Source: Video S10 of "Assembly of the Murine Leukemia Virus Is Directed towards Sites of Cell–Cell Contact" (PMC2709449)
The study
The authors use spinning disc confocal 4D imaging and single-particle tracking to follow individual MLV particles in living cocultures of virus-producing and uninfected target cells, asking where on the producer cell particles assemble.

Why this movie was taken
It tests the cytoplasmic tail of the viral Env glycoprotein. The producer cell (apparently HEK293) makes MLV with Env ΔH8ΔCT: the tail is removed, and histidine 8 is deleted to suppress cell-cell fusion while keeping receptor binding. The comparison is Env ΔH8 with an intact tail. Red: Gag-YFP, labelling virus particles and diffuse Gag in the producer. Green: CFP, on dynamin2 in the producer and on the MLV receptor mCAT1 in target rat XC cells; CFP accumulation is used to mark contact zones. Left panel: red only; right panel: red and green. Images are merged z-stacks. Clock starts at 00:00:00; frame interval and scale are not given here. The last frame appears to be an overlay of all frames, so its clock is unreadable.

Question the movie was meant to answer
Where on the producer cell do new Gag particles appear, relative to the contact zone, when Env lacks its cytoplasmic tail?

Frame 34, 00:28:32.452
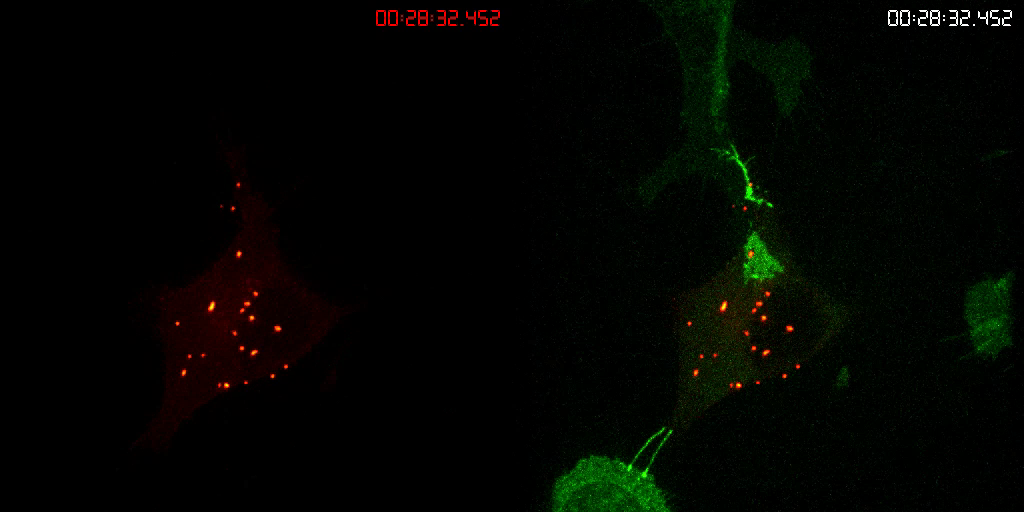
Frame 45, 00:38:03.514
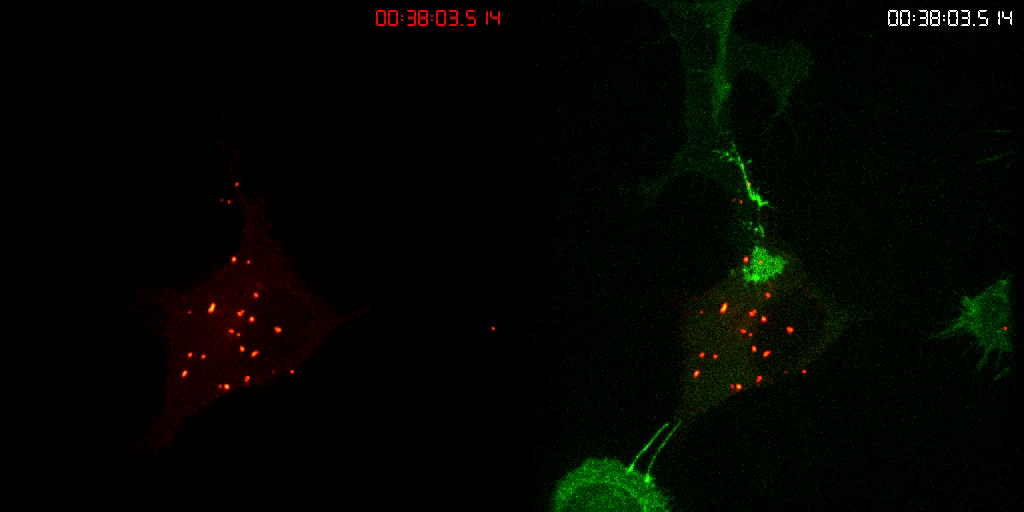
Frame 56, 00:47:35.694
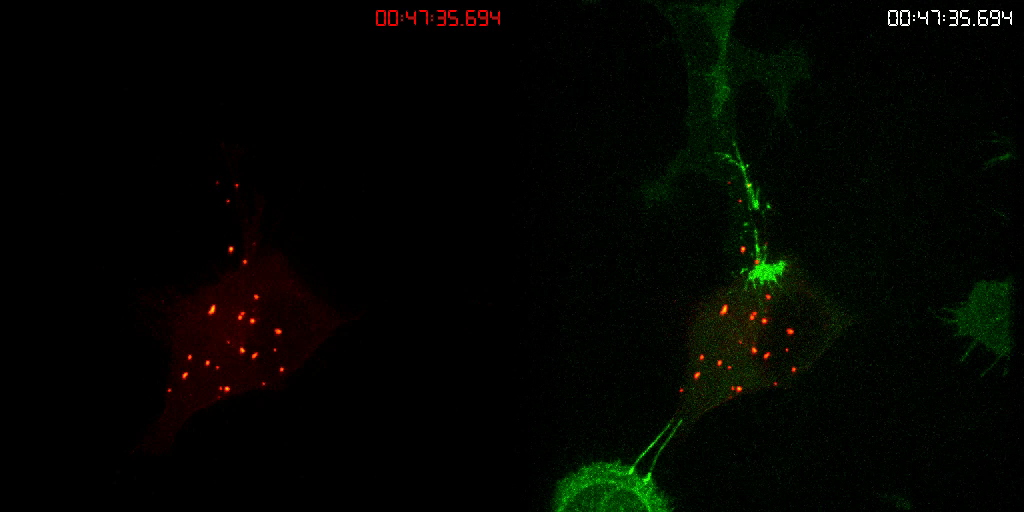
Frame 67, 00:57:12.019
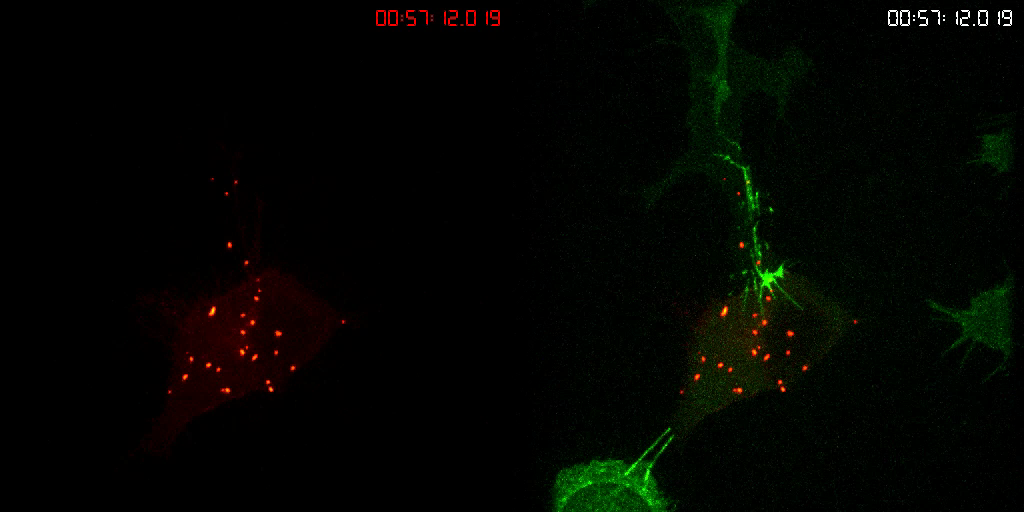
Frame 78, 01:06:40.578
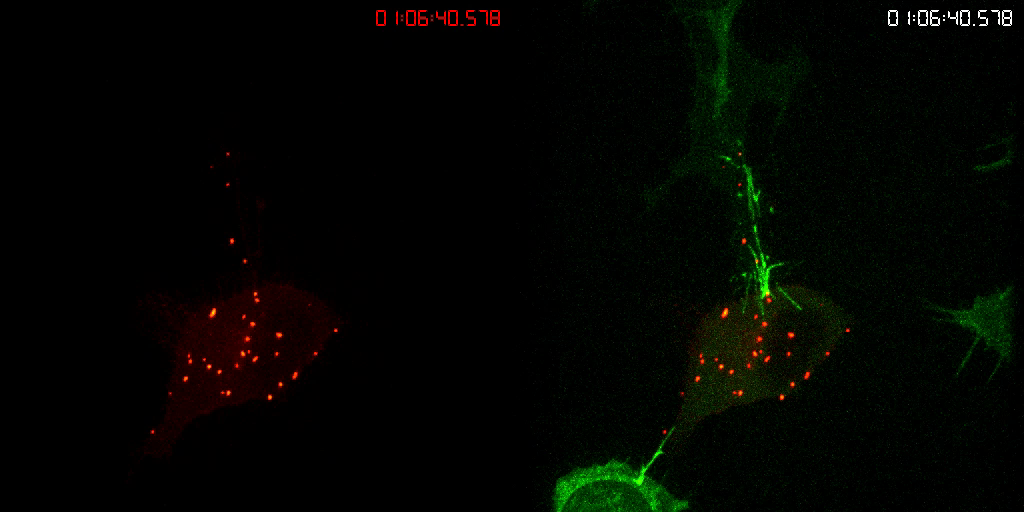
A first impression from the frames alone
Contact-grown Gag reverses direction at about 36 min, leaving the producer's drift and creeping toward the target. Seen: from the start, the older patch punctum shifts slowly in the same direction as the body puncta, though farther. At about 36 min (near frame 43), as the producer's edge passes it, it turns and creeps steadily back toward the target's foot until the end. The punctum above the tip, nearly still before, starts moving the same way at about the same time and by a similar distance. Body puncta keep their original slow drift. Inference: the reversal could mark a hand-off, when a particle stops moving with the producer and starts moving with the target or a shared fibre. That would give a transfer time without a fusion or uptake marker, and would show that tailless Env still supports capture. Elastic recoil of a producer retraction fibre could give the same motion.

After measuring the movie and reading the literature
Virus particles at a contact reverse toward target
In one cell pair, two virus particles at the contact first moved with the shrinking contact patch, then turned and crept toward the uninfected cell, and two others began moving the same way earlier, but the movie cannot show whether the neighbour had taken them over.

The tests that would decide the cause are missing: separate membrane markers for the two cells, the original z-stacks and a scission or uptake marker. What follows is therefore mainly about motion.

The turn of the main punctum is real. It moves away from the target until frame 43 (36:18), then back toward it for about 25 pixels, roughly 4 µm. None of eight body puncta reverses, and registration to the body leaves the turn in place. It is not swapped with its new neighbour.

The reader's timing does not hold. The four contact puncta change motion at frames 32, 32, 43 and 61, and only two of the four truly reverse. Before its turn the main punctum moves with the shrinking contact patch, four times faster than the body. I first thought that turns coincided with the producer's edge passing. A direct test went against this: the main punctum is still inside the producer outline when it turns and leaves it about 12 frames later, and the later patch punctum also turns while inside. Only the upper punctum is at the edge. The turn is thus not a transfer clock.

Does the target carry the particles? The main punctum ends clearly outside the producer outline, beside the red fibres in a dim green strip, and holds a constant distance from one green spot over 30 frames. But only 3 of 10 green tracks outside producer cytosol move toward the target, against 6 of 14 inside it. There is no general target-side flow, receptor and dynamin share one colour, and one matched spot is weak evidence. Recoil of one fibre as a unit fits poorly, since a Gag punctum on the bright fibre barely moves and puncta nearest the foot are fastest. Separate invisible tethers remain possible. I put hand-off at about one half.

The paper reports release and migration to the target for intact Env and plots one path that goes out, back and out; Fig. 12 shows a transmission phase. For tailless Env it reports assembly sites only; Fig. 11F and Table S3 show no turn. In two comparison movies target-ward motion is common: 9 of 10 ΔH8 tracks, none reversing, and 24 of 48 wild-type tracks, with three unverified candidates.

What is left as new is small: in one cell pair, contact particles made with tailless Env still move toward the target. That is a known behaviour in a mutant that keeps receptor binding.

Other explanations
Recoil of a producer membrane tether or fibre, or release of tension as the patch contracts (about 35%). For: the turn comes while P1 is still inside the producer outline; 6 of 14 green tracks within producer cytosol also move toward the target; tethers without cytosol would be invisible. Against recoil as a single unit: P5 on the bright fibre is nearly static (-0.11), some fibre green is static (-0.08), P2/P3 near the foot are faster (-0.61 to -0.65) than P1/P4 (-0.33 to -0.35), and one punctum near a red fibre runs back into the producer in frames 57-66. Separate tethers are not excluded.
Particle on substrate or under the cells, dragged by the lamella (about 12%): cannot be excluded in merged z.
Stage drift, repeated frames, or identity swap (about 3% together): against, checks.

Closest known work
Nearest opened: PMC2709449 (source). Same: MLV particles at HEK293/XC contacts released and moving to the target. Differs: shown for intact Env. Left as new: target-ward motion of a few contact particles with tailless Env, and two sharp turns, in one cell pair. PMC4785137 (review, passages opened): MLV surfing and directed reverse movement toward the body of mCAT1 cells, producer pull on bridges; no tailless Env in those passages. PMC2628976 (Sherer 2007; tried, not open; known only through the review and source). PMC2518865 (HPV16 on filopodia and retraction fibres; search abstract only).

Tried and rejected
Rejected: global drift; repeated frames; identity swap; one common turn time; my own first claim that turns coincide with producer-edge clearance (a check contradicts it for P1 and P4); my first use of the co-moving green spot as strong evidence of target flow (3 of 10 tracks). Whole-track fits for P2 (52) and P3 (17) were replaced by windowed fits because motion is multi-phase. P4 before frame 39 is P1 mislinked and was excluded; its turn follows an abrupt 10 px jump at frames 55-60. Phase correlation of green cells reflects shape change and was not used. S2 counts may include the authors' white ticks and link errors.

